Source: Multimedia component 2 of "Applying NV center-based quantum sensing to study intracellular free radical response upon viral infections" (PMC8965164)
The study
The authors use fluorescent nanodiamonds, bare or coupled to Semliki Forest virus (SFV), as sensors of free radicals in baby hamster kidney (BHK-21) cells exposed to the virus. They also film labelled virus on the cells.

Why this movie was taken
It belongs to the virus-tracking experiments. SFV was labelled with the lipid dye DiO, which self-quenches when crowded in the virus membrane and brightens when diluted into another membrane. Virus was bound to cells for 45 min at 4 °C, unbound virus washed off, and the stage quickly warmed to 37 °C (time 0). Only DiO fluorescence shows, apparently false-coloured from blue (low) to red (high); cells are not visible. Single panel, 150 by 150 pixels. The paper gives one frame per 5 s for 25 min in total; this file may cover only part, and no clock or scale bar is visible. The file has no descriptive caption: it is probably DiO-SFV without inhibitor, but virus coupled to nanodiamond is possible.

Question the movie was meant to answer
Does the DiO signal of individual virus particles change over time after warming, and if so when and by how much?

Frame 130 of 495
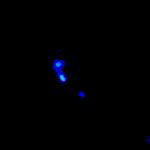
The system is Semliki Forest virus (SFV) meeting the surface of BHK-21 cells, which are present but unseen because only DiO in the viral lipid envelope is imaged. SFV is an enveloped virus about 70 nm across, carrying E2 for receptor binding and E1 for fusion. Cold holds bound virus at the surface; from other work, warming lets clathrin-coated pits take it up within minutes. Mild acid in early endosomes then frees E1 to insert into the endosomal membrane and fuse it with the envelope, releasing the nucleocapsid into the cytosol. Fusion would also dilute the crowded DiO into the larger membrane, relieving its self-quenching, so a sudden brightening of one particle would suggest fusion.

A few separate DiO sources are visible: a brighter pair joined by weaker signal, a dim isolated one, and a faint one at the field edge. The rounder member of the pair has already brightened from a faint spot since the first frame; its total signal roughly doubled while it became broad and disc-like, probably out of focus. Its compact neighbour began as the brightest source and is now easing and elongating. The slow rise lacks the suddenness of one fusing virion. The dim spots may be single virions and the pair several clumped virions. Whether any are still at the surface or already in endosomes cannot be told.

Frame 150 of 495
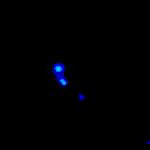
The virus-derived DiO sources hold together and are carried along slowly, with no sign yet of a fusion event. All four shift the same way, which is most simply drift of the sample after rapid warming, although movement of the unseen cell could add to it. The brighter pair travels somewhat farther than the two dim sources, so it edges toward the isolated spot. That small excess could be virions moving with the cell surface or in slow endosomes, but no fast directed run, as expected of motor transport along microtubules, is visible.

The rounder member of the pair now has a brighter core, whereas its elongated neighbour looks slightly dimmer. The rounder one had already brightened and faded once in this interval, so focus or detection noise explains this as well as dequenching. The weak signal between the two persists, consistent with clustered virus or simply optical overlap. The isolated source stays dim, so its DiO is probably still in an unfused envelope.

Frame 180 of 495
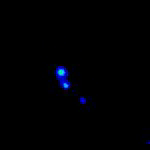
The rounder DiO source brightens a little further, and this time the gain outlasts the flicker, so slow lipid mixing between viral envelope and host membrane is possible. Its core is steady at first, steps up about midway and, despite a small dip, stays brighter to the end. The gain is small, roughly a sixth in peak and in total signal, and continues a rise already under way rather than starting one. One or a few virions in a cluster could be fusing with an endosome and relieving their DiO quenching; hemifusion would do the same, so it does not prove nucleocapsid release. The elongated neighbour does not brighten in step, which argues against a change in illumination, but local refocusing or rearranging virions remain possible. The isolated source gains only slightly, so most of its DiO is probably still quenched.

The pair keeps its spacing and travels with the isolated source, including a brief shared step back, while the faint edge source ends almost where it began. This weakens my earlier reading of drift common to all four; movement of the underlying cell is also plausible, though the edge source is cut off.

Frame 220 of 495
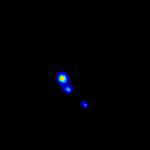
The rounder SFV source takes a larger step up in peak DiO signal, but mostly by becoming sharper, which weakens the case for a burst of viral lipid mixing into a host membrane. Its core changes little at first, jumps before midway and holds. A further spike just before the end lasts only one exposure and mostly falls back. Peak signal ends about half as high again, while the total rises only about a tenth because the spot narrows. Dequenching in some virions of a cluster could supply the small real gain. Its elongated neighbour dims and blurs at the jump, so a general rise in illumination does not explain this; the plane of focus passing from one to the other does.

The isolated source also brightens and the edge source disappears at that same moment. The isolated source's gain is modest but lasting, and could be partial dequenching, yet focus or cell height could produce these changes together. All sources shift sideways at that moment, so the edge source has probably left the field.

The rounder source also closes slightly on its neighbour, while the neighbour and isolated source keep their spacing. It therefore has a little motion of its own, perhaps inside a moving endosome, on top of the shared shift.

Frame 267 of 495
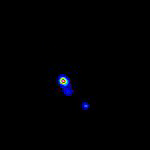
The rounder SFV source stays at its raised DiO level, as expected if some viral lipid has already mixed into a host membrane, and at the end it jumps to its brightest yet. The changes before it are less convincing: the core peaks midway, falls back, partly recovers, then jumps. The final rise could be further virions fusing and unquenching their dye, but it rests on one exposure, approaches the top of the scale, and comes with a narrower spot and no rise in total signal.

At both peaks the elongated neighbour dims and blurs and the isolated source is slightly brighter, as at the earlier jump. Sources lying at different heights as the cell or focus shifts explain this reversible pattern well. Dye or virions passing from the neighbour to the rounder source is possible, but no transfer is visible.

The three sources step back and forward together, so most of their motion is shared and probably belongs to the cell or stage. The neighbour lags a little, so the rounder source gains on it while the neighbour falls back slightly from the isolated source. That slow closing could be virions shifting within a clump, or the clump tilting, rather than transport.

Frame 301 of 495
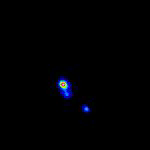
The rounder SFV source ends in a sustained bright state, which fits viral lipid already mixed into a host membrane, but no clear new fusion step is visible. The jump that closed my last note was transient: the core falls straight back, then climbs gradually to about that earlier peak and stays near it. A slow recovery resembles returning focus more than the sudden brightening expected when one virion fuses.

At the initial fall the elongated neighbour brightens and the isolated source dims, again suggesting sources at different heights. By the end, however, all three are bright together, so this see-saw cannot explain everything; better overall focus or modest dequenching in the isolated source remain possible.

The rounder and isolated sources step back once, then advance together at nearly fixed spacing, probably with the cell or stage. The neighbour edges slightly closer to the rounder source, perhaps virions rearranging within a cluster or sharing slowly moving endosomes, but the two stay distinct and no merger is visible.

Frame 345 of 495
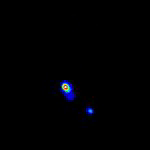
The isolated SFV source steps up in DiO signal near the start and stays brighter, gaining roughly a third to a half over its level just before, although it remains low on the scale. Partial dequenching as some of its lipid mixes with a host membrane is possible, and so is a change of height that brings it into focus. The rounder source meanwhile keeps its high signal without a further lasting step. Its core only flickers near the top of the scale, where a small additional fusion would be hard to see. Its bright area does not spread, so any membrane now holding the dye is probably too small to resolve.

The elongated neighbour loses its local peak: it fades as the isolated source brightens, returns, returns once more weakly near midway, and then stays lost. Its signal broadens rather than clearly falling in total. Blurring, or virions moving apart within a cluster, therefore fits better than bleaching, and weaker illumination is unlikely because the other two sources do not fade.

All three creep the same way at nearly fixed spacing, probably carried by the cell or stage rather than by independent endosome transport.

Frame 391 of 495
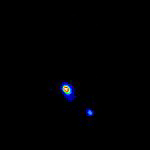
The SFV sources have settled into a plateau, with no new sign of fusion. The rounder source stays near the top of the scale with only flicker in its core, which fits viral lipid that mixed into a host membrane earlier and is still held there. A bright clump kept in focus would look the same. Its persistence argues against strong bleaching, so bleaching is a less likely reason for the neighbour's earlier fade. The isolated source also holds the raised level it reached in the last interval, still low on the scale. A gain that lasts this long could be partial dequenching, but better focus would also persist.

The elongated neighbour does not recover its peak and remains a faint shoulder. The rounder source moves toward it slightly, mostly in the second half, and also gains a little on the isolated source as all three creep the same way. That excess could be an endosome moving slowly within the cell, or virions rearranging in a cluster. It is too small and unsteady to call motor transport, and no merger can be resolved.

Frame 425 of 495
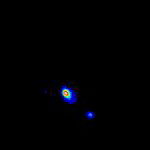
The SFV pair turns: the faint neighbour, which had trailed beside the rounder source, swings round by roughly 15 to 20 degrees so that it points more toward the isolated source, while the spacing hardly changes. A clump tilting or rolling as the cell beneath it moves would do this, as would virions rearranging in a slow endosome. The rounder source travels about twice as far as the isolated source, and the neighbour's far edge travels roughly with the isolated one. The two overlap, but merger cannot be resolved.

No lasting rise suggests new fusion. The rounder source dims around the middle and only partly recovers, while the neighbour brightens beside it. That exchange fits sources at different heights or overlapping light better than dye passing between membranes.

The isolated source falls from its raised level at the same time as the rounder core and partly recovers with it. This is the opposite of dequenching, and the shared dip and recovery favour focus over bleaching. It also makes focus a likelier cause of the isolated source's earlier gain. A very faint spot appears beside the rounder source only at the end, possibly a virion entering focus, or noise.

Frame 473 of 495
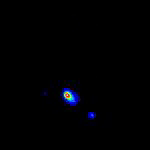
The rounder SFV source stays bright but somewhat below its earlier plateau, with no rise that suggests new lipid mixing. Its core dims early and partly recovers late, while the elongated neighbour brightens and stays brighter to the end. Part of the pair's light has thus passed from one to the other, with the total almost unchanged. Shifting focus or overlap within a tilted clump explains this more simply than fusion; dye moving between the two is not excluded. The isolated source stays dim, which gives no sign of dequenching.

The rounder source and its neighbour now advance as a unit at almost constant spacing, after one brief step back shared by all three, and gain too little on the isolated source to exceed the jitter. Their earlier approach has stopped; virions held in one clump or slow endosome, carried with the cell, fit this.

The very faint spot returns three times near the same place, usually but not always when the core is brighter. It is thus more likely a real, dim virion moving in and out of focus than noise.

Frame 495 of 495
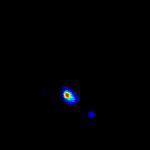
The rounder SFV source ends the movie still bright, with no new sign of lipid mixing. Its core dims, peaks once more, drops sharply for one exposure and partly recovers. The isolated source dims and brightens largely in step, so shared focus or illumination changes explain this better than fusion. All three step back and return together, but the rounder source and its neighbour no longer gain on the isolated one, so there is no sustained endosome transport here.

The very faint spot reappears once near its old place, which supports a real dim virion, but it is missing when the core peaks, so any link between the two is loose.

Over the whole movie, only the rounder source brightened strongly and stayed bright. Much of its peak came from sharpening as its neighbour blurred, although its total signal also rose. Virions fusing within a clump remain plausible, but a focus change is not excluded. The isolated source rose for a time and then fell back close to its earlier level, so lasting dequenching of its virions is not shown.

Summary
Semliki Forest virus enters BHK-21 cells by receptor binding, clathrin-mediated uptake and acid-triggered fusion in early endosomes, as known from other work [PMC5025721]. Fusion should dilute DiO out of the viral envelope and relieve quenching. The file shows each image for about five frames, so 495 frames hold about 99 images. At the stated 5 s per image that is about 8 min, or 1 s per frame, if no images were left out; its start relative to warming is unknown.

At first a compact source was brightest, with a faint rounder source beside it, a dim isolated source and a faint edge source, which left the field near frame 195. The rounder source brightened gradually to about frame 300 and stayed bright, about a fifth dimmer after frame 405. Its neighbour elongated, blurred and lost its separate peak around frame 330, then brightened again as a shoulder. The isolated source rose, held from frames 305 to 400, then dimmed. All crept the same way. Entry, acidification and nucleocapsid release were not visible.

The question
Partly. DiO signal changes in individual sources. Read as sixteen equal steps of the colour scale, the rounder source's peak rises about sevenfold from the first 30 frames to frames 350–400 and its total about fourfold. These are rough display values: the steps are coarse, the lowest is black and the neighbour overlaps. After frame 130 its total rises only about 1.6-fold while its peak rises more than fourfold, because the spot narrows. Over the same period the neighbour broadens without losing total signal, so much of the peak rise looks like refocusing. The isolated source reaches about 2.5 times its frame 105–150 total and then falls most of the way back. The rise is slow, unlike another movie of this study, where a DiO spot beside a nanodiamond more than doubles in bright area abruptly and stays larger. Lipid mixing in a clump is plausible, but neither single-virion fusion nor nucleocapsid release is demonstrated.

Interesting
1. The pair compacts and turns: its spacing falls from about 16 pixels to 13 at frame 130 and 6 by about frame 400, and its axis swings toward the isolated source, fastest around frames 390–425. Virions might be gathering in one endosome or a pit, or a clump might be tilting, which would also suit the exchange of sharpness between the two. The change is fairly certain, its cause is not. Three-dimensional imaging with Rab5 and clathrin markers would test this.

2. The pair's rounder member travels about 1.4 times as far as the isolated source, and over the first 130 frames the edge source moves least of all, without fast runs. Motion that falls off across the field fits local deformation of the cell better than stage drift alone; a slowly moving compartment is also possible. I am moderately sure of the excess motion. Tracking against a membrane marker and fixed beads, with and without nocodazole, would separate these.

3. The rounder source brightens gradually and stays compact, while the isolated one gains only for a time. Several virions in a clump might fuse at different moments and blur single steps into a ramp, but focus could produce the same, and this is a guess from one example. A z-stack and a second, non-quenching label on many particles, compared with and without bafilomycin, would test it.

